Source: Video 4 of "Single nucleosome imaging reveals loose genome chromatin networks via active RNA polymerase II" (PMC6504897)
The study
The authors label individual nucleosomes in living human cells and track them to measure local chromatin motion across the nucleus, in different nuclear regions and under different transcriptional conditions.

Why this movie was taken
It films the nuclear periphery, at the bottom surface of the nucleus, where lamina-associated, condensed chromatin is enriched; other movies film the nuclear interior. The cell is a living RPE-1 cell (human retinal pigment epithelium, hTERT-immortalized) stably expressing histone H2B-HaloTag; no drug treatment is stated. A very low dose of TMR HaloTag ligand labels a small random fraction of H2B, so each bright dot is taken to be one nucleosome. Single greyscale panel, one fluorescence channel, background subtracted. Oblique laser illumination (561 nm, continuous), angled to capture the nuclear surface; 100× objective. 50 ms per frame, 100 frames, about 5 s. No clock, label or scale bar is visible in the frames supplied; the analysis used 65 nm per pixel, but it is not stated whether this file keeps that scale.

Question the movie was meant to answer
How do individual nucleosomes at the nuclear periphery behave over a few seconds?

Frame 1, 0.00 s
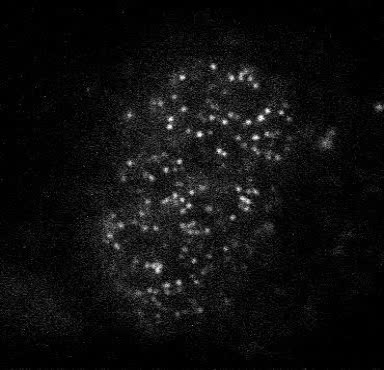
The chromatin pressed against the bottom of this RPE-1 nucleus is a long DNA-protein polymer folded into compact domains, many of them held to the lamina and inner nuclear membrane. Each nucleosome wraps DNA around a histone octamer containing two H2B copies. In other work, nucleosomes in living cells jiggle under thermal forces but are restrained by the connected fibre, by contacts with neighbouring nucleosomes, by cohesin and, here, by lamina tethers. Because only a rare H2B-HaloTag carries TMR, each dot can report one nucleosome's local motion, and the experiment asks how freely such nucleosomes move in this condensed, anchored layer.

At this moment, roughly 150 labelled nucleosomes are scattered across the oval nuclear footprint, with no mitotic chromosome shapes, which fits an interphase nucleus. Many are compact spots, as expected for H2B held in chromatin; freely diffusing H2B would smear within a 50 ms exposure. Fainter, blurred dots are probably nucleosomes slightly out of focus, and the tight groups may be several labelled nucleosomes close together. With so few histones labelled, the dark gaps do not indicate missing chromatin. The few signals outside the nucleus are probably not chromatin. One frame cannot yet show mobility.

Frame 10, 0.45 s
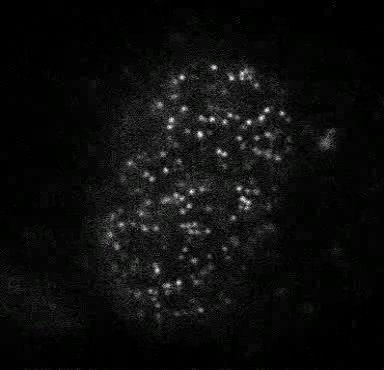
The nucleosomes in this lamina-facing layer stay where they are: over nearly half a second most keep their positions to within about a spot's width, and close pairs and small groups hold their arrangement. Freely diffusing H2B would have crossed much of the nucleus in that time, so these histones are evidently built into chromatin. Their small position shifts fit thermal jiggling on a restrained fibre, though lamina tethers, compaction and fibre connectivity cannot be told apart here. The neighbours also show no obvious shared drift, so the nucleus itself is nearly still.

A few nucleosomes vanish or dim in place, including one near the upper nuclear edge and part of the tight group in the lower nucleus. That partial loss supports the group holding several labelled nucleosomes. TMR bleaching or blinking, or a move out of focus, is more likely than histone loss from DNA. A few others brighten in place, probably by refocusing or dye recovery.

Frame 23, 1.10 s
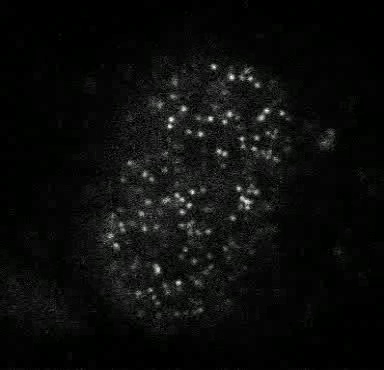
The nucleosomes at the nuclear periphery remain confined: with more than a second now elapsed, surviving ones still sit within about a spot's width of where they were at 0.45 s. Two close pairs in the upper half keep their spacing and orientation, so neither partner has wandered off. This suggests chromatin that wobbles around a local position, as expected for a tethered, crowded fibre, although slow unconfined movement would need measured tracks to exclude.

The main change is loss of signal. One nucleosome near the upper right edge disappears between 0.65 and 0.80 s, and another at the upper left edge between 0.80 and 0.90 s. Their neighbours stay put, and such abrupt loss in place fits single TMR molecules bleaching or blinking better than chromatin moving away. An unusually bright spot in the upper half drops by 0.65 s and then persists, so it probably held two dyes on nearby H2B molecules, perhaps within one nucleosome.

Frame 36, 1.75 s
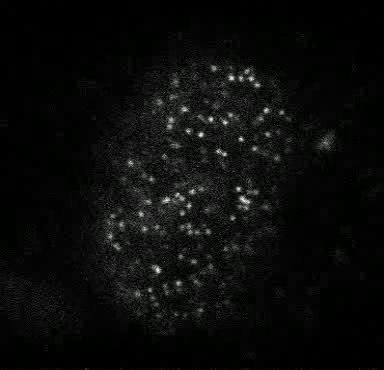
The peripheral chromatin still holds its labelled nucleosomes in place, and what changes is mostly which ones remain visible. The two close pairs in the upper half keep nearly the same spacing and orientation, with only sub-spot wobble. Holding neighbour relations this long weakens the idea of slow free wandering, though tether and crowding effects still cannot be separated by eye.

One nucleosome right of centre in the upper half stays visible through 1.65 s and is gone at 1.75 s, while those on either side persist. Another close by disappears between 1.10 and 1.20 s. Such abrupt, isolated losses again suggest TMR bleaching or blinking.

A nucleosome near the left edge instead dims between 1.30 and 1.40 s and stays faint beside a steady neighbour. It may have shifted slightly in depth, or lost one of two dyes; intensity alone cannot decide. At the top of the nucleus, a small group becomes easier to resolve without rearranging, more likely through focus or dye fluctuation than chromatin opening.

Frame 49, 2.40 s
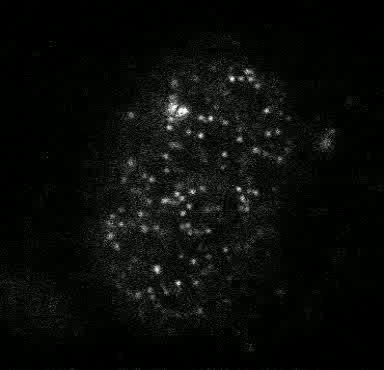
The peripheral chromatin stays locally confined, but a patch several nucleosome spots wide flares within the upper left of the nucleus between 2.30 and 2.40 s. Nucleosomes around it keep their places, so chromatin has not visibly gathered there. Gathering would also be far too fast, and the sparse label offers few H2B molecules to collect. A bright TMR-containing particle or dye aggregate passing into the illuminated layer, perhaps below the nucleus, is more likely. Its true depth is unknown, and its glare hides the nucleosomes it overlies.

Elsewhere, one partner of the close pair near the centre of the upper half vanishes between 2.10 and 2.20 s while the other stays put, as expected if one TMR bleached or blinked. The bright cluster at mid-right dims between 1.85 and 1.95 s, leaving separate spots at stable positions, further evidence that several labelled nucleosomes were overlapping. A nucleosome at the top and another just below that cluster are lost or nearly lost by 2.40 s.

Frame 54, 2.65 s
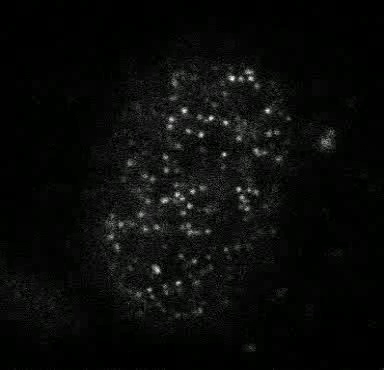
The peripheral chromatin comes through the flare undisturbed: the glare persists at 2.45 s and is gone by 2.50 s, and a compact nucleosome spot then stands where it was brightest, with two more just beside it. These spots stay put through 2.65 s and neighbouring nucleosomes keep their arrangement, so the chromatin here shows no sign of having gathered and dispersed. A lifetime of only about 0.1 s strengthens the case for a bright particle briefly entering the illuminated layer, although a short burst of emission from one is also possible. Its identity and depth remain unknown.

Elsewhere, confinement continues with sub-spot wobble. A dot at the upper left edge, which had been visible only from about 2.30 s, fades at 2.45 s and is lost by 2.50 s. So short a stay fits a label blinking or passing through focus better than the bleaching of a steadily followed nucleosome. In a close pair just to the right of the flare, the left partner weakens by 2.60 s while the right stays bright, with little change in their spacing, which suggests dye fluctuation or slight defocus rather than separation of the chromatin.

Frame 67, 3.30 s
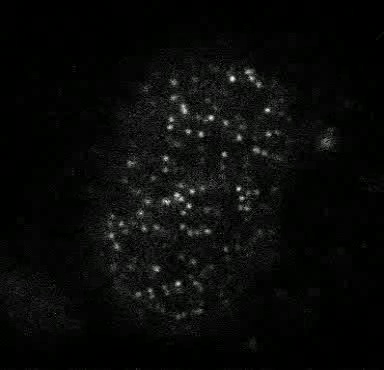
The peripheral chromatin keeps its nucleosomes confined past three seconds, with close pairs and the mid-right group holding their spacing. One nucleosome spot in the upper left changes from round to elongated between 3.05 and 3.10 s and keeps that shape through 3.30 s. The original spot stays in place as the lower lobe, and a new lobe stands about one spot's width above it. A second H2B label close beside it has probably become visible through dye recovery or refocusing; a moving nucleosome would have left its old position.

The bright spot in the lower nucleus dims between 3.10 and 3.20 s yet persists, suggesting that one of several overlapping dyes switched off. The middle member of the top group is lost between 3.05 and 3.15 s while its neighbours stay, again fitting TMR bleaching or blinking.

Just outside the right nuclear edge, a diffuse patch is seen only at 3.20 and 3.25 s. Its brief appearance outside chromatin, as short as the earlier flare, supports the flare being a passing fluorescent particle, though the two need not share an identity.

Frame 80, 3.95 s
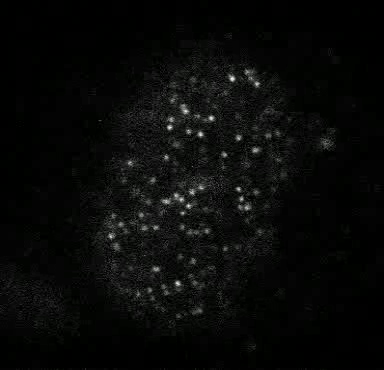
The peripheral chromatin remains locally confined near four seconds: surviving nucleosomes in the mid-right group and central row wobble by less than a spot's width and keep their neighbours. The elongated spot in the upper left still has two lobes, and at 3.60 s the lower is brighter. That supports two nearby H2B labels rather than one nucleosome caught moving.

The most striking single event is a flash left of centre. The lower partner of a vertical pair fades and flickers until 3.55 s, flashes at 3.65 s to become one of the brightest spots in the nucleus, falls at 3.70 s and is gone by 3.75 s, while the upper partner stays. TMR blinking before final bleaching is a likely reading, though movement in depth or a second emitter at that place could also contribute.

Other nucleosomes drop out more simply, as bleaching or blinking would give: a bright one near the upper right edge between 3.30 and 3.40 s, and another right of centre between 3.55 and 3.60 s. One near the upper left flares at 3.60 s, then fades over several frames, so dye fluctuation or a small change in depth is also possible.

A diffuse signal outside the right nuclear edge stays put throughout, so extranuclear fluorescence is not always transient, and it gives only weak support for my passing-particle explanation.

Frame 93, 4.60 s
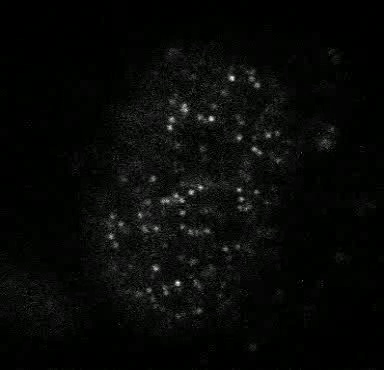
The peripheral chromatin is still confining its nucleosomes at 4.6 s: the surviving members of the central row, the mid-right group and the top cluster keep their neighbours and only wobble within about a spot's width. Any difference in mobility from the nuclear interior would need measured tracks and a matching interior movie.

Several nucleosomes disappear at different moments. In a neighbouring pair of the upper half, the left one goes at 4.05 s and the right between 4.15 and 4.30 s, so the pair ends without its partners separating. One right of centre and another near the left edge are lost between 4.05 and 4.15 s, and one below the central row by 4.30 s. The upper partner of the former vertical pair left of centre goes between 4.35 and 4.40 s, and one member of the top cluster fades by 4.50 s. Such scattered, independent losses fit TMR bleaching or blinking, which limits how long each nucleosome can be followed.

On the right, a single spot becomes a resolved pair by 4.50 s after a brief haze at 4.30 s. A label had been visible at about this second position near 2.6 s, so a second H2B label has probably come back into view, though a small local shift remains possible.

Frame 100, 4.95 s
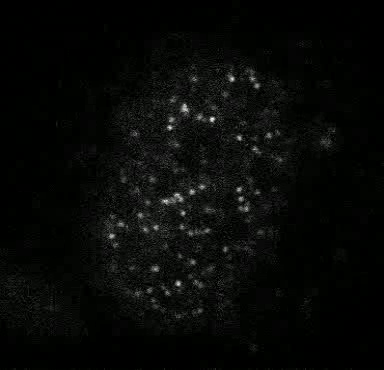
The peripheral chromatin stays confined to the end of this roughly five-second record. The nucleosomes of the central row, the mid-right group and the top cluster keep their neighbours and wobble by less than a spot's width. Anchored, crowded fibre would behave this way, but the movie cannot show how much of the restraint comes from the lamina.

Labels still appear as well as disappear. One nucleosome becomes visible at the upper left edge by 4.80 s, stays clear at 4.85 s, then weakens, while another brightens at the top by 4.80 s and persists. Neither is seen travelling there, so TMR recovery or refocusing is likely. Elsewhere, a nucleosome left of centre dims by 4.80 s but remains faintly in place, and the right partner of a pair in the lower right flickers faintly, then is lost by 4.95 s.

The newly resolved pair on the right keeps its spacing as its lower member weakens, supporting two H2B labels rather than a local shift.

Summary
Chromatin at the nuclear periphery is a folded nucleosome fibre. In other work, lamina tethers, crowding and fibre connectivity limit its thermal motion. In this RPE-1 nucleus, rare TMR-labelled H2B molecules report that motion. From 0.00 to 4.95 s, surviving nucleosomes wobble by less than a spot's width and keep their neighbours, and the nucleus hardly drifts. Their typical rms wander is about a sixth of a spot's width, near 50 nm if the file keeps 65 nm per pixel, and that includes localisation error. Freely diffusing H2B would not hold position this way, so the tracked histones are evidently built into chromatin.

What changes most is which nucleosomes are visible: about 150 at the start, about 100 at the end. Many vanish abruptly and singly, for example at 0.75–0.80, 1.65–1.75 and 3.55–3.60 s, as expected from TMR bleaching or blinking. Some spots dim stepwise, including the lower bright spot at 3.10–3.20 s, so they probably held several dyes. One left of centre flashes at 3.65 s just before it is lost. A few nucleosomes appear without visible travel by 4.80 s. A patch flares at about 2.40–2.45 s without disturbing its neighbours, probably a passing fluorescent particle rather than chromatin gathering; another, outside the nucleus, lasts equally briefly at 3.20–3.25 s.

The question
Nucleosomes at the nuclear periphery behave as locally confined particles: over about five seconds they jiggle around nearly fixed positions without wandering away. The frames at 0.00, 1.10, 2.65, 3.95 and 4.95 s show this best, through the central row, the mid-right group and the surviving top cluster. Tracked spots support it: their mean squared displacement climbs quickly at first, then only slowly, by about a fifth between 0.5 and 1 s. The movie answers the question partly. Dye loss shortens many tracks, and this movie alone cannot show that peripheral chromatin moves less than interior chromatin, nor how much restraint comes from lamina tethers. The study's companion movie of an untreated RPE-1 nucleus, tracked the same way, gives about 1.7 times the mean squared displacement at 0.5 s. That is one cell each and assumes equal scale, but it agrees with slower peripheral nucleosomes measured in HeLa cells (PMC5072619).

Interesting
1. Neighbouring nucleosomes keep their spacing for seconds, as in the upper-left vertical pair from 0.00 to 4.95 s. They may share a chromatin domain and move coherently, or simply be confined separately. Stable spacing is clear; shared motion is not, since half-second displacements of near neighbours correlate only weakly (about 0.05, against 0.02 for distant spots), and localisation error may hide more. Two-colour H2B tracking could compare displacement correlation with pair distance, before and after cohesin depletion.

2. The upper-left nucleosome spot becomes two-lobed at 3.05–3.10 s and remains so to the end. A second H2B label probably appeared, because the original spot stays in place as one lobe. After about 4.4 s the lobes lie slightly closer together, by a fraction of a spot's width; this may be a small relative movement of two nucleosomes or a third overlapping dye. Photostable dyes and localisation of each lobe in three dimensions would distinguish them.

3. A diffuse signal persists outside the right nuclear edge, fading to about half by the end. It could be ligand in a vesicle or, less likely, H2B in a micronucleus. Its persistence is clear, its identity unknown. DNA, lamin and lysosome markers would test this, with ligand-treated cells lacking HaloTag as a control.

